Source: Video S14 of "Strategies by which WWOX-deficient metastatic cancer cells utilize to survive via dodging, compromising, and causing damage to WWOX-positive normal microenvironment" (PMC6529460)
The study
The authors grow two cell populations on either side of a gap of about 500 µm, left by removing a culture-insert, and film them by time-lapse microscopy. They ask how cells lacking the tumour suppressor protein WWOX and cells that have it behave when they face each other.

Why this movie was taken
It pairs human breast cancer MDA-MB-231 cells (WWOX-negative) with mouse L929 fibroblasts (WWOX-positive) in medium without serum; the same pair was also filmed with 2% serum. The image is a single grey transmitted-light view with no fluorescent marker, so cell identity, WWOX level and cell death are not reported by any colour. In the companion movies of this pair MDA-MB-231 is on the left and L929 on the right; the legend of this movie does not state the sides, but they are probably the same. Cells were kept at 37 °C with 5% CO2 in the companion movies, with a frame every 10 min; the interval is not stated for this one. No clock or scale bar is visible in the frames supplied.

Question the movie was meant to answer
Without serum, how do the cells on each side move, and does their shape or condition change over time, on one side, both or neither?

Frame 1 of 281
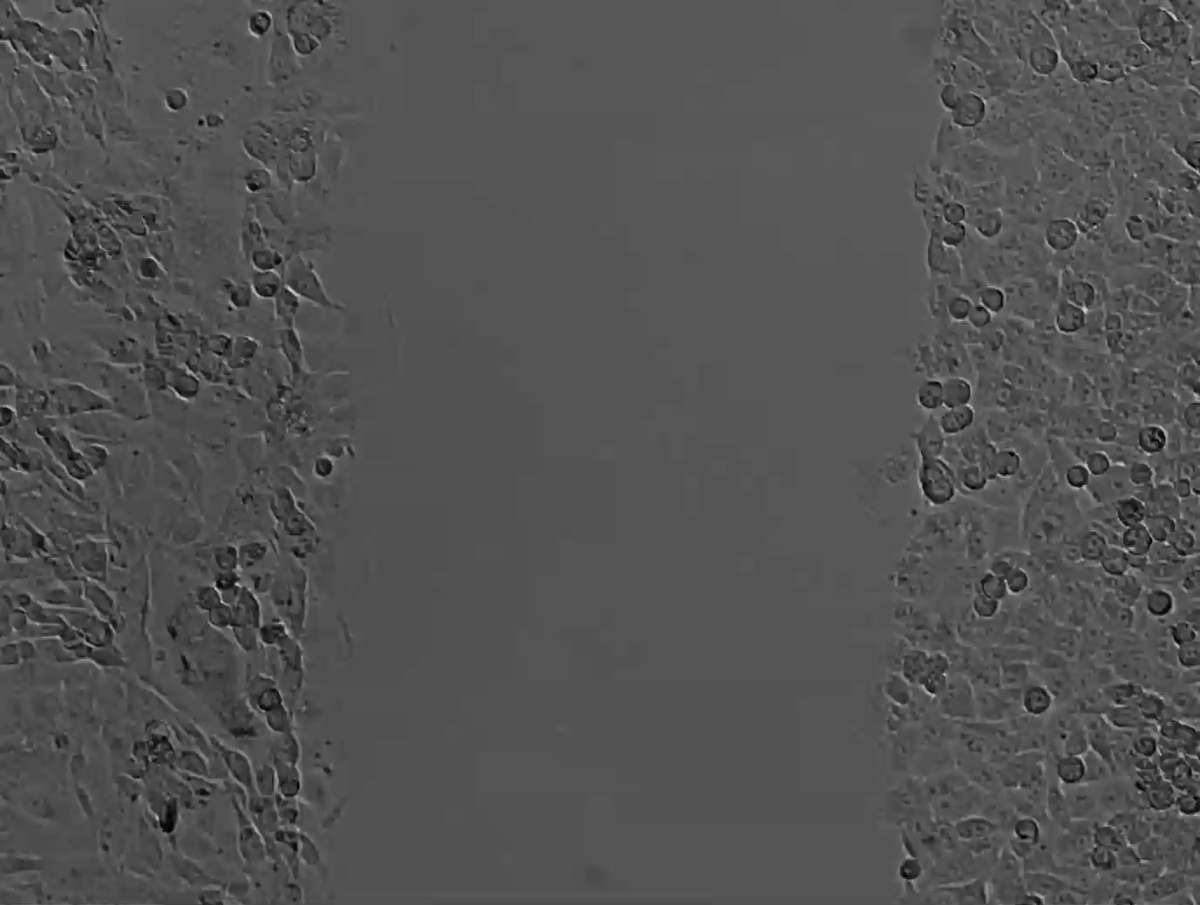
Two populations that differ in the tumour suppressor WWOX face each other across an empty strip of about 500 µm, and each still has the straight front left by the insert. The left cells are probably human MDA-MB-231 (WWOX-negative) and the right ones mouse L929 fibroblasts (WWOX-positive). The shapes fit this but do not prove it: spindle-shaped and very flat cells lie in an uneven layer on the left, while closely packed polygonal cells form a nearly continuous sheet on the right.

A free edge normally prompts cells to extend actin-driven lamellipodia, grip the substrate through integrins and crawl into the space. Serum supplies growth factors and lipids that support this crawling, as well as survival and division. Without it, cells must rely on their own secreted signals, on contacts with neighbours and perhaps on signals diffusing across the gap. The experiment therefore tests both motility and endurance.

At this point no cell bridges the gap. Some left-edge cells are already spread, with thin processes or faint lamellae reaching into it; the right front is more compact. Round cells sit on both sides, singly and in clumps. They could be dividing, loosely attached or dying, and one frame cannot separate these, so they are the baseline for judging later decline.

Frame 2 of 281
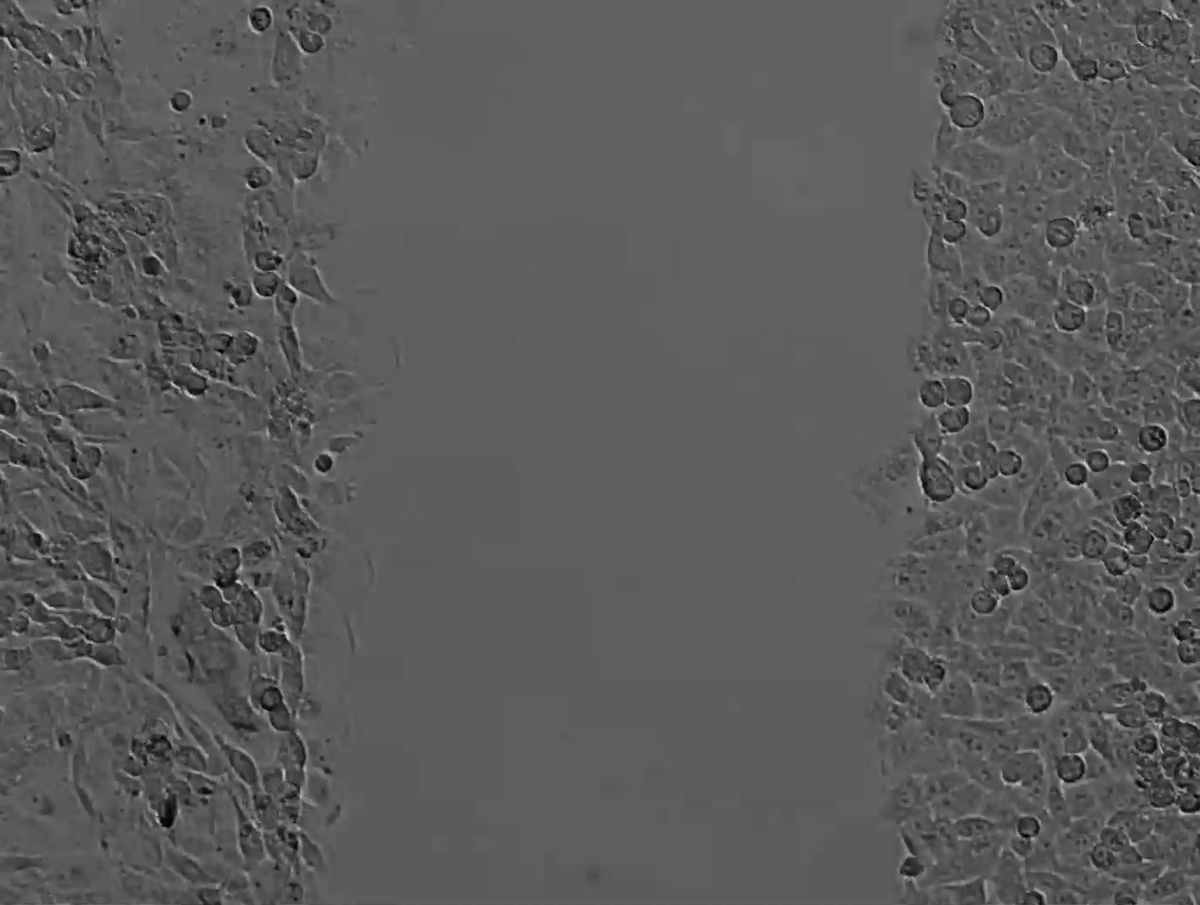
Cells at the left margin are probably spreading their leading edges before moving their bodies, the usual first response to free space. Several left edge cells carry thin, curved lamellae, and one sits slightly farther into the gap, while the nuclei and thick cell bodies behind them hardly move. On the right, a very flat sheet of cytoplasm lies beside the large rounded cell at mid-front. It was already there in the first frame and only stands out better now because the image is brighter and sharper, so it is not a burst of new protrusion; the right front as a whole holds its place. Branched-actin assembly at the membrane probably maintains these thin edges, using machinery already in the cells, so missing serum has not made them collapse on either side. A later forward shift of the cell bodies would show that adhesion and contraction have turned protrusion into migration.

Most round cells stay round and a few in clumps shift slightly against each other, as loosely attached cells would. None clearly divides or breaks up, so their fate remains open, and neither population shows a general decline.

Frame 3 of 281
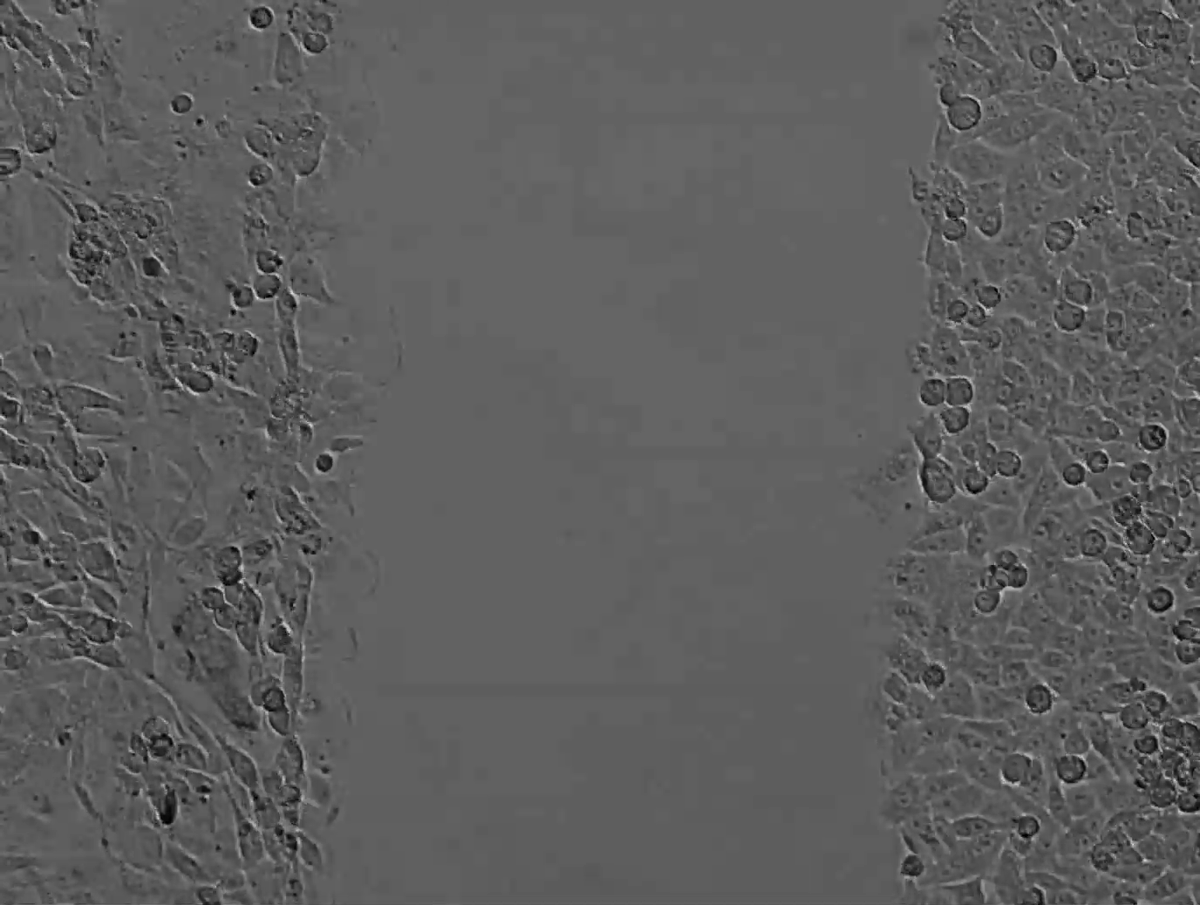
Protrusion continues to outpace body movement, and on the left the gain is now very small. The thin curved lamella of one mid-front left cell reaches slightly farther into the gap, while neighbouring arcs and the cell bodies behind them stay almost in place. This fits membrane extension by actin assembly, balanced by retraction or waiting for firm adhesions, but the step is too small to give a rate. Behind the edge, some spindle cells change outline and shift against their neighbours, so the looser left layer is remodelling inside as well as at its margin.

On the right, the broad flat sheet at mid-front holds its position, and the packed cells behind it barely move, perhaps because contacts with neighbours restrain them. The clearest change is at the lower margin, where a lobed, granular cell draws part of itself into a compact dark sphere: a cell rounding up by cortical contraction, or an early sign of damage. One round cell in the mid-front clump becomes lobed and could be starting to divide. Most other round cells on both sides persist, and there is no general decline without serum.

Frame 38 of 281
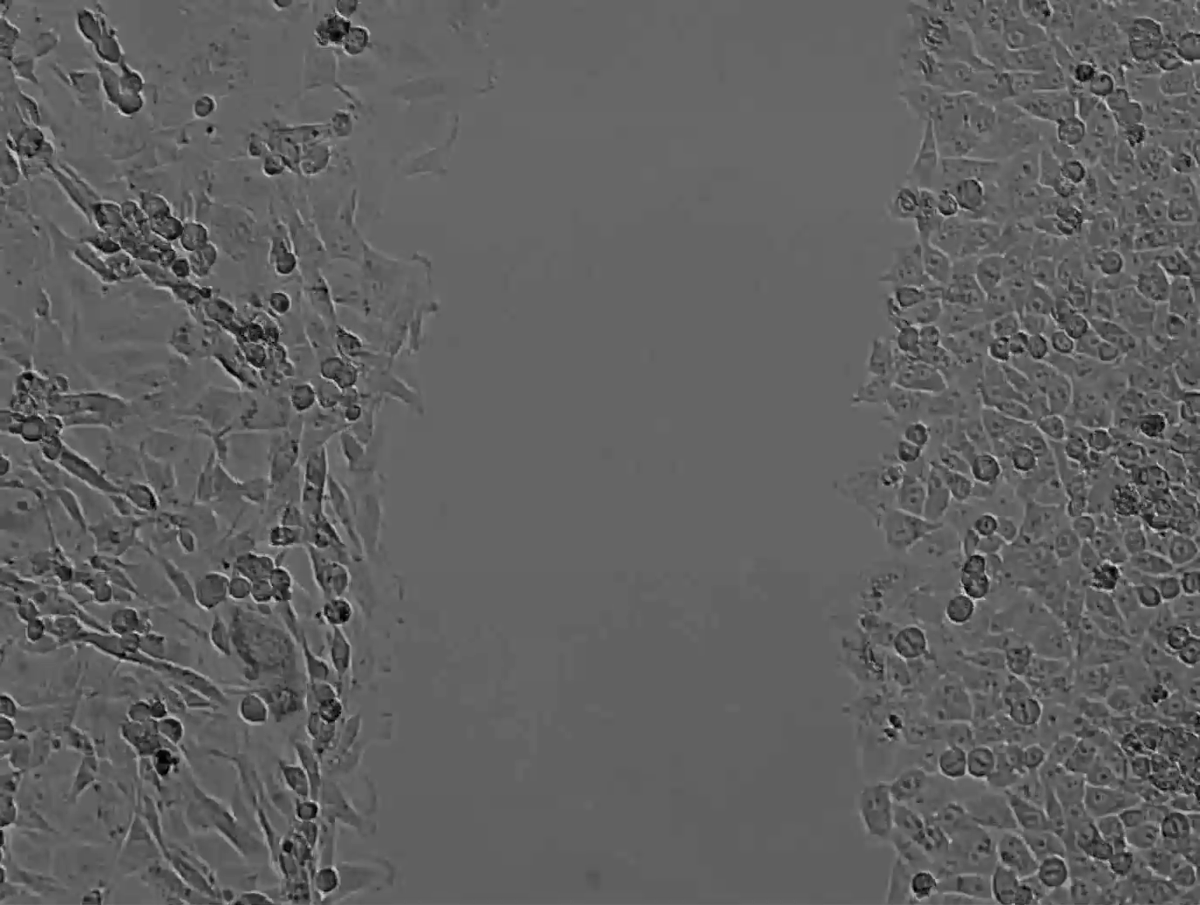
Both populations have now turned protrusion into migration, so the cells can still grip the substrate and pull themselves forward without serum. On the left, the front becomes ragged: upper cells spread wide lamellae and spiky processes well into the gap, while the rest of the edge gains less. Nuclei and cell bodies follow over a shorter distance. Behind them, many cells lengthen into spindles, pulling away from neighbours and opening spaces, as expected of weakly cohesive mesenchymal cells such as MDA-MB-231.

The right front advances about half as far but as a connected sheet, so contacts with neighbours probably slow these cells without stopping them. Many of its round cells turn out to be dividing: near mid-front, spheres with a bar across the middle, as chromosomes lined up at metaphase would look, split into equal pairs within a few frames and the pairs then flatten. Lack of serum has therefore not stopped proliferation there.

On the left, round cells gather into cords and clusters, probably through weak attachment and pulling by the cells beneath. On the right, a few cells and patches near the front and deeper in the layer look rough, granular and dark, possibly from local blebbing or death, but most of the sheet remains intact.

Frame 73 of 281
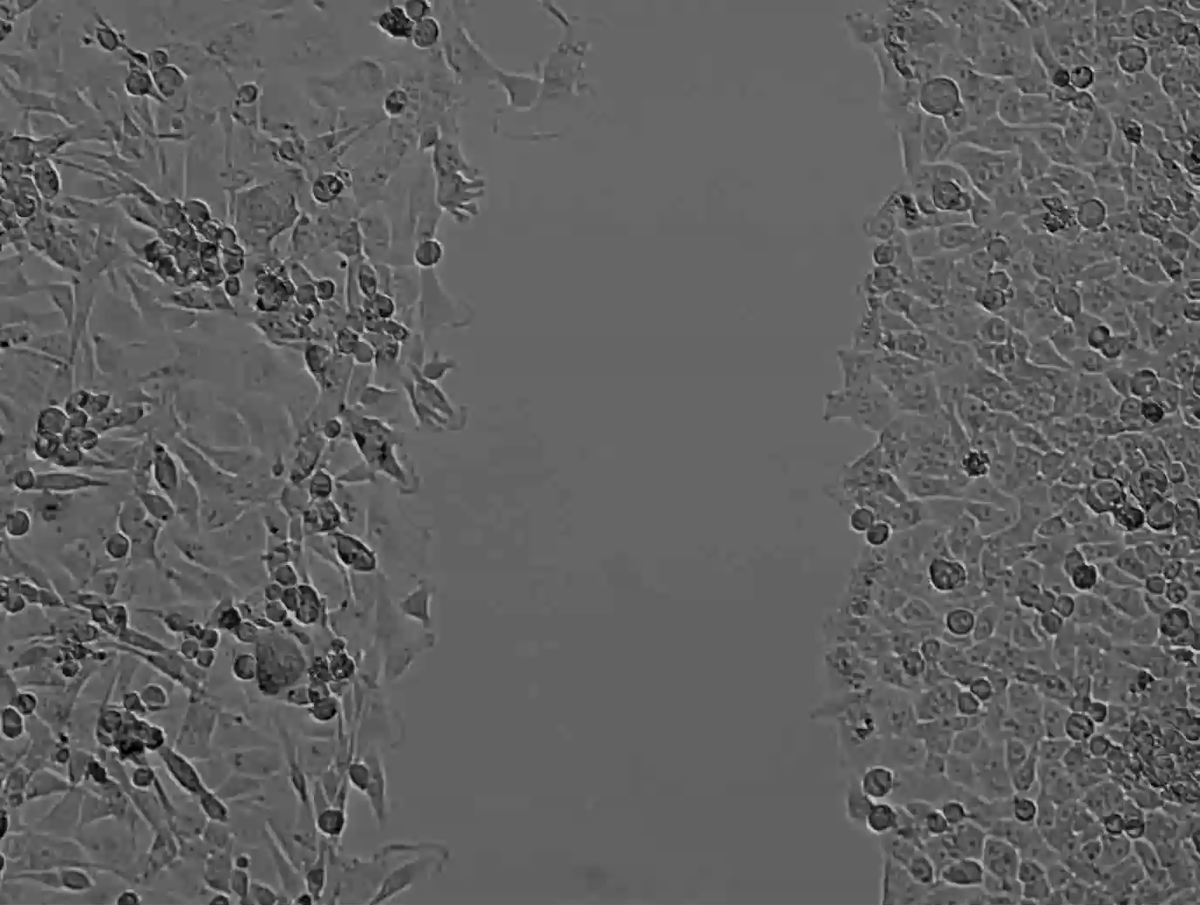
Left-side cells now move as individuals, with frequent turns, rather than as a united front. Near the upper margin, one leading cell spreads a broad lamella far into the gap, while a fan-edged cell reaches out just below it. At mid-front, a cell stretches along the margin into a club with a leading lamella, held by one long thin tail. Between two consecutive frames the club disappears and a round cell sits near the root of the tail, roughly 80 µm back if the gap was 500 µm, probably the same cell. Recoil that fast fits failure of the front adhesions under a tail still pulled tight by actomyosin, not slow reversal of protrusion. It stays round for several frames, and a second leader above it also pulls back and rounds up, so the left front advances despite repeated loss of its most exposed cells. Behind the edge, round cells stay clustered, and one very large granular cell becomes more compact, perhaps losing its grip.

The right sheet edges forward steadily with its contacts largely intact, and division is plain: at its lower front a cell rounds up, shows a bar of chromosomes and splits into two, and several others do the same deeper in. Scattered dark, granular cells hint at local death, but neither population collapses and no cells have met across the gap.

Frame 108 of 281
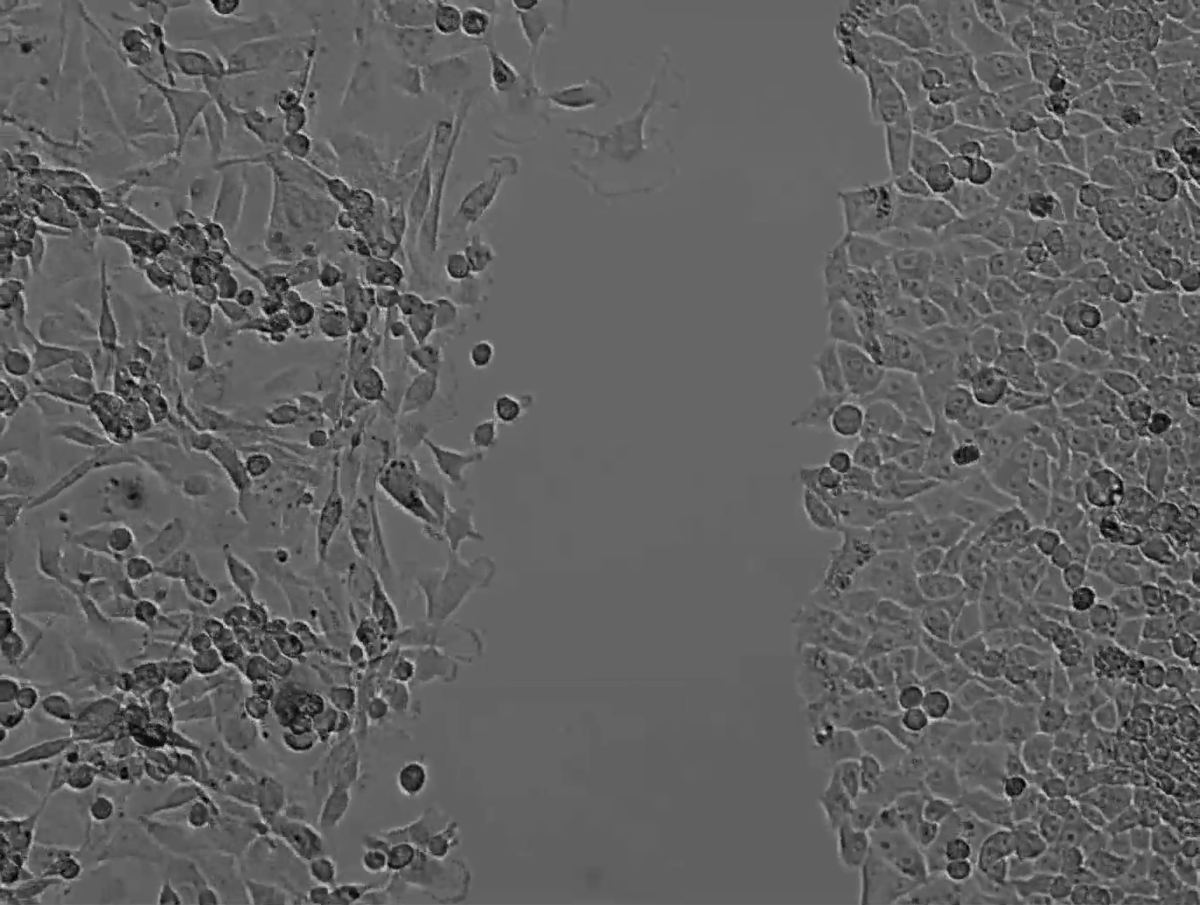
Without serum, the left population now sheds single cells into the gap, while the right one keeps advancing as a joined sheet. The upper left leader breaks its tail and comes free, sweeping forward behind a curved lamella, then slows and rearranges thin extensions. It can still polarise without neighbours, but protrusion no longer gives much net travel, as if its direction is unstable.

Adhesion also fails in places. Near the left mid-front, a stretched cell shortens and rounds, and other isolated round cells lie ahead of the margin. The one near the lower left edge looks two-lobed for a while but becomes a single sphere again without separating, so weak attachment or a failed division seems likelier than a normal mitosis. A dark granular clump slides over the large granular cell, leaving a smaller, dark mass ringed by round cells; the cell may have collapsed, or may only be covered.

On the right, the front gains modestly and its polygonal contacts persist. The round pairs at the margin flatten into spread cells, completing the divisions, and one unusually large round cell behind the lower front splits into three, a multipolar mitosis. Dark, shrunken cells persist for many frames without recovering, as dying cells would, so birth and loss run side by side in this sheet. The populations remain apart.

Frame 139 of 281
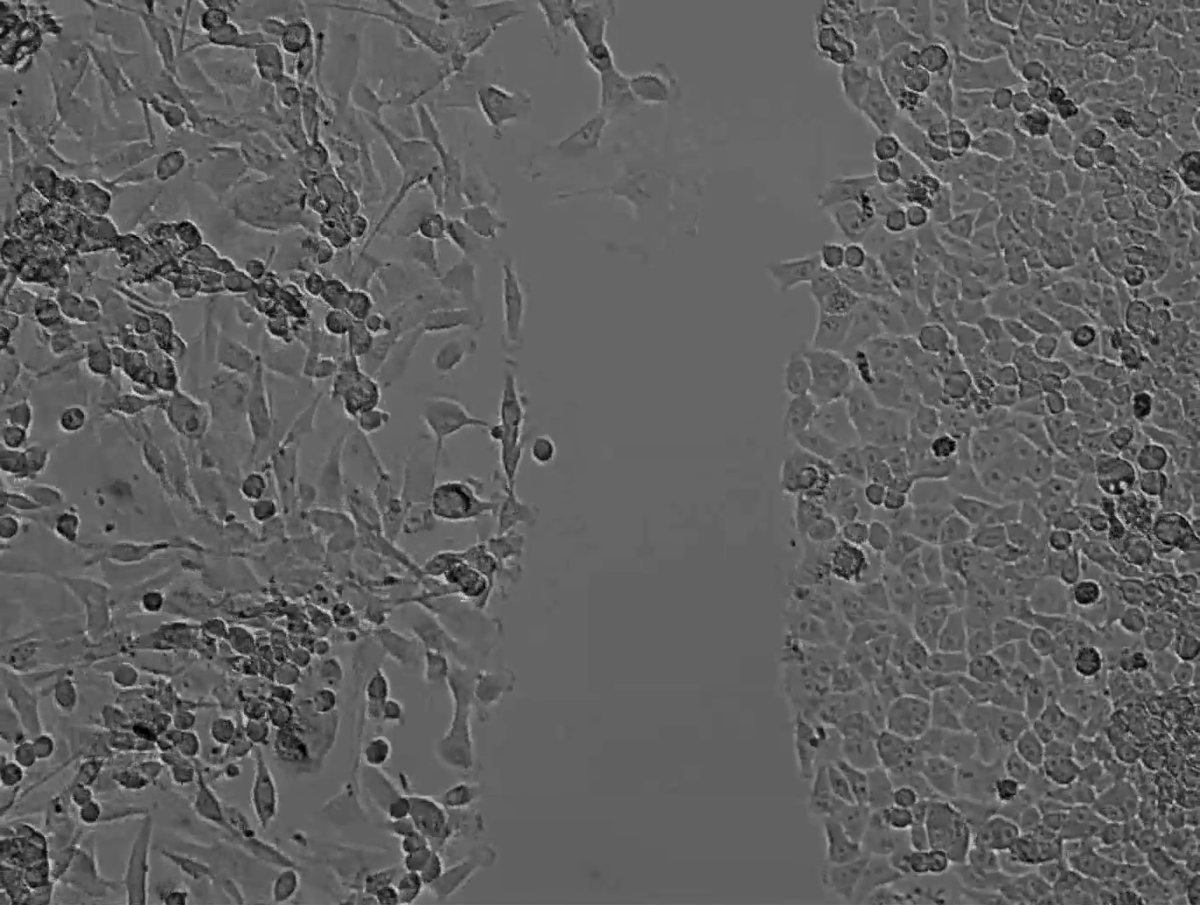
Without serum, the left front still advances at about its earlier pace, but its farthest cell does not. The detached leader stays nearly where it was and thins into a barely visible flat sheet, so it keeps its grip but has lost drive. Several cells have come up behind it in a loose chain, perhaps along the surface it crossed or through contact with each other. At mid-front, some spindle cells lie parallel to the margin instead of pointing into the gap, yet the margin moves forward, so single cells turn and round up while the group still gains ground.

A second large granular cell, close to the mid-front margin, shortens and rounds early, then stays mostly round but tethered by a short process. That could be failed adhesion, a stalled mitosis or early death. Deeper in the layer, round cells gather into rougher clumps with small fragments among them, suggesting some death there.

The right sheet creeps forward with contacts intact, apart from one pointed protrusion high on its front. Round cells at its upper margin split into pairs one after another, so division continues. At the same time, dark, shrunken cells are accumulating: about nine strongly dark bodies now lie in a strip of sheet that held about two at the start. This fits rising death, mostly well behind the front and within a sheet that otherwise holds together.

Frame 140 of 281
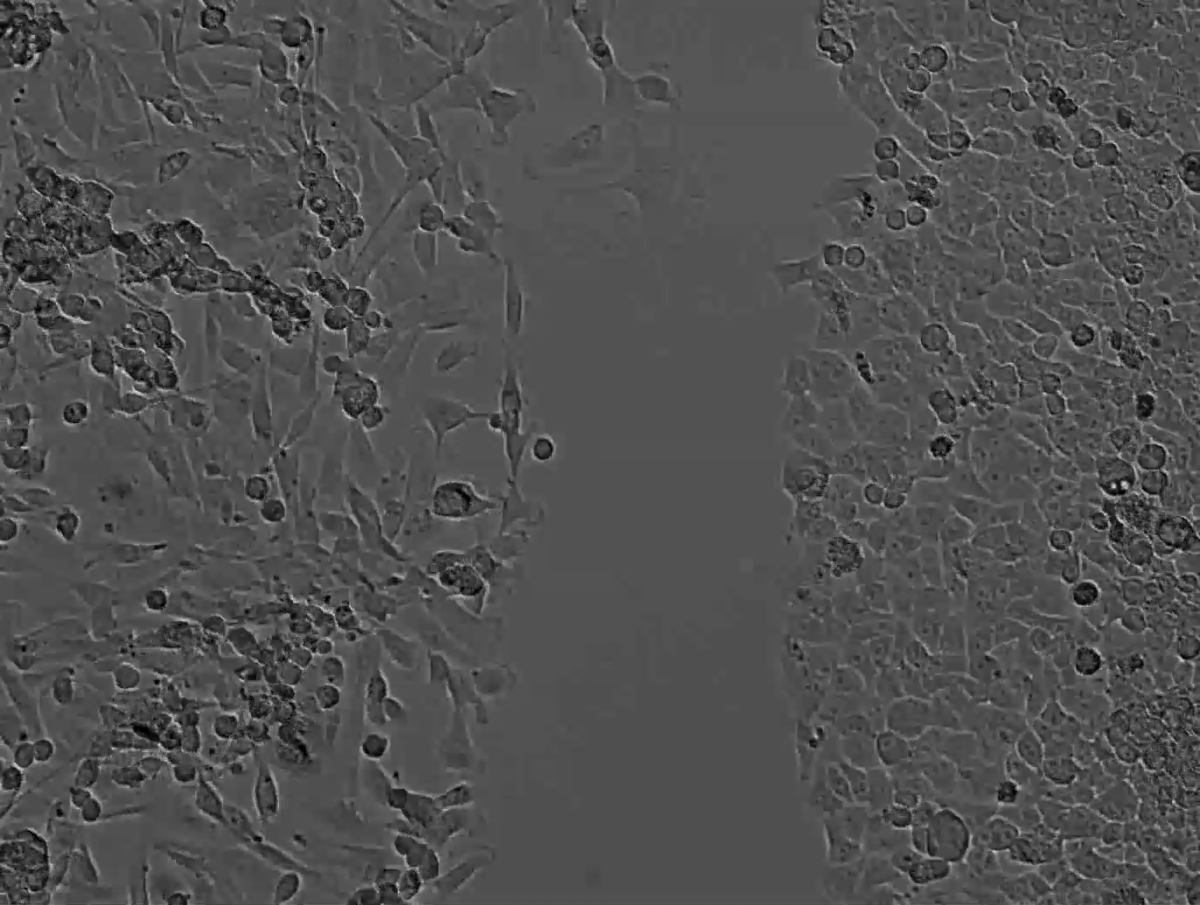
Over this single step the left cells adjust their local contacts and shape but make no clear net advance, which supports the earlier picture of active but poorly directed crawling. In the loose chain behind the detached leader, one follower seems to draw in its link to the cell behind and sit as a more compact body with a faint sheet around it, probably because weak cell–cell adhesion gives way under contraction. Deeper in the layer, spindle cells slide and change outline by small amounts, while round cells shift in their clumps, as loosely attached cells would. The isolated round cell ahead of the mid-front stays put and unsplit.

The right sheet holds its front, including the pointed protrusion, and its dark granular cells persist without spreading damage. The whole image loses brightness and contrast here, so fainter cell borders and lamellae are not evidence of cells thinning, detaching or dying.

